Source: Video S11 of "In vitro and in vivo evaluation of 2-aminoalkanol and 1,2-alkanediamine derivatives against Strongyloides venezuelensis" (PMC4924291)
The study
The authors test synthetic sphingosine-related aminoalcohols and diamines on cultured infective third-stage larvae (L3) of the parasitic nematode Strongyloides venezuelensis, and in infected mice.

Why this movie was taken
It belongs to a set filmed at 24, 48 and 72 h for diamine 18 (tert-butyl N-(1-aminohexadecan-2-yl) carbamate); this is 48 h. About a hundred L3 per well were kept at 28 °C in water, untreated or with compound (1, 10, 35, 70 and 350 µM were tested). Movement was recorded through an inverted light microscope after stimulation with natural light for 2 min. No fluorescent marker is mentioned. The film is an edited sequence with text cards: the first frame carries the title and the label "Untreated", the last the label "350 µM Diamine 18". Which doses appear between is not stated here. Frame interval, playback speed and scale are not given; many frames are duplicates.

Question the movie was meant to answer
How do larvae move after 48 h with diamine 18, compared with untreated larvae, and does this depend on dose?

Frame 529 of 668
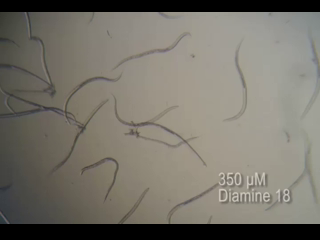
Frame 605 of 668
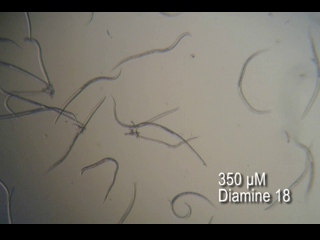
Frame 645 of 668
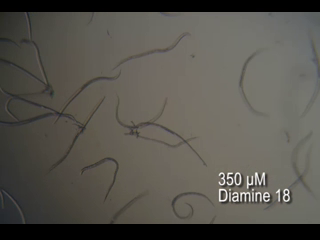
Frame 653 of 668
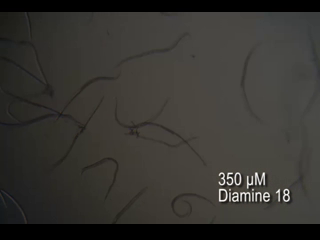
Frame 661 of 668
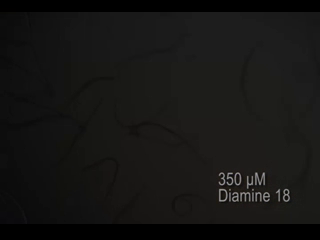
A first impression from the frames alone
At the highest dose the movers slow down, although dorsal-ventral alternation survives. The frames show the right-hand larva straightening its lower hook (557), carrying it to the other side (574-609), holding a C for tens of frames and opening by 653. The bottom-edge larva arches, straightens and reverses over about 50 frames. The timed untreated larva needed about 19 frames for a whole beat, and the best 35 and 70 µM swimmers about 13-15. Slowing therefore appears as a different effect from stopping. It is an inference that the motor circuit still patterns both sides but cycles slowly, through low energy, weak excitation, altered inhibition or failing muscle.

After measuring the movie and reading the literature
Poisoned worm larvae beat slowly before stopping
In one film of threadworm larvae kept for 48 hours in the strongest dose, the larvae still moving bend from side to side more slowly than untreated ones, a sluggish state that worm-drug scoring scales already include.

Healthy Strongyloides infective larvae thrash in water. At 48 h in 350 µM diamine 18, about ten regions of the field still move, and they move slowly. No capture rate, temperature or repeat well is available, so every comparison is between single fields.

Three larvae were followed. The free right-hand larva swings its paler half from a hook on one side to a hook on the other between frames 531 and 611, holds until about 637, then opens; its darker half never changes side. The bottom-edge larva does alternate, passing straight near frames 533, 583, 621 and 651, periods of about 88 and 68 frames. The blurred right-edge body goes right, left, right in about 70. Alternation therefore survives in two of three and only in half the body of the third.

Over the field, moving patches take a median 10.2 frames to lose half their self-similarity, against 2.7 untreated, 2.9 at 35 µM and 7.4 at 70 µM. Repeated frames do not explain it. But the contrast per larva is smaller than the first reader thought: one untreated larva, timed cleanly, needs 29-40 frames per beat, and another holds a loop for over 20 frames. Slowing per beat is thus nearer twofold.

Other movies narrow the meaning. Of three others with movers at 350 µM, two show slowing (diamine 18 at 72 h, 7.2; diamine 17 at 48 h, 8.7) and one does not: at 24 h a free larva beats in 12 frames among still neighbours. Slowing is strongest with aminoalcohol 4 at 35-70 µM. It is shared between compounds, begins below the top dose, and does not rise steadily with time. S2, S8 and S11 reuse one untreated clip, leaving three independent controls.

The likeliest reading, an inference, is general decline: poisoned larvae become sluggish before they stop. No larva was watched from slow to still. A motor circuit that cycles slowly while patterning both sides is compatible but untested; weak muscle, low energy or a cool well would look alike.

The paper counts larvae as moving or dead and reports LC50 and dose and time dependence; I found no speed in the parts read, and neither figure shows this test. Graded slowing is already a scoring scale in Strongyloides ratti, from fast and continuous to sporadic movement of one end (PMC11458022). This film adds only rough beat periods for another compound.

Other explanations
1. Capture-rate or playback difference between clips. For: no clock; edited film. Against: repeated-frame fractions are alike and a 12-frame beat occurs in another 350 µM clip; neither excludes a different capture rate. About 12%.
2. Healthy larvae resting or cooler. For: temperature per clip is unknown; untreated larvae also hold loops for over 20 frames and one beats in 29-40 frames. Against: 0-5% of moving tiles in 3 independent untreated fields are slow, against 91% here. About 15%.
3. A specific circuit effect, slow rhythm with both sides still patterned. For: 2 of 3 larvae bend both ways repeatedly. Against: the best-resolved larva reverses once, in one half of the body only; slow muscle or low energy would look the same. About 5%; not testable here.
4. Passive drift or dragging. Against: the right-hand larva bends free of contacts beside stationary bodies. About 3%.

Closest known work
Nearest: PMC11458022 (opened by keyword passages). Strongyloides ratti L3 scored 4 fast and continuous, 3 slower but continuous, 2 slow and discontinuous, 1 sporadic movements at posterior/anterior parts only, 0 none, with example videos. Same: slow and partial-body movement as grades between normal and still; the paper also tests diamines and aminoalcohols, by migration. Differs: species; commercial drugs in the scored test; no beat periods in the passages read. Left as new: approximate beat periods for three larvae under diamine 18.
PMC8705154 (opened by keyword): S. ratti scored 0-3, dead to maximal motility.
PMC2982823 (opened by keyword): bulk real-time motility of S. ratti L3 under drugs, not single-larva beats.
PMC2729753 (not opened, abstract): thrashing frequency as an index of drug effects in C. elegans and parasitic nematodes.
PMC11174433 (not opened, abstract): C. elegans lacking SPL activity accumulates sphingoid bases and has diminished motility.

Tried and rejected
Principal-component traces in boxes give unreliable periods: the bottom-edge larva scored one crossing although it alternates. The top/bottom endpoint read-out failed on the curled larva and was replaced by midlines. Slowing by repeated frames was tested and not supported. Thresholds and window length do not change the order of untreated and 350 µM at 48 h. An untreated per-larva check went against the large contrast claimed by the first reader, so the per-larva claim was narrowed. Calling the movers "few" was dropped after the motion map showed about 10 moving regions.

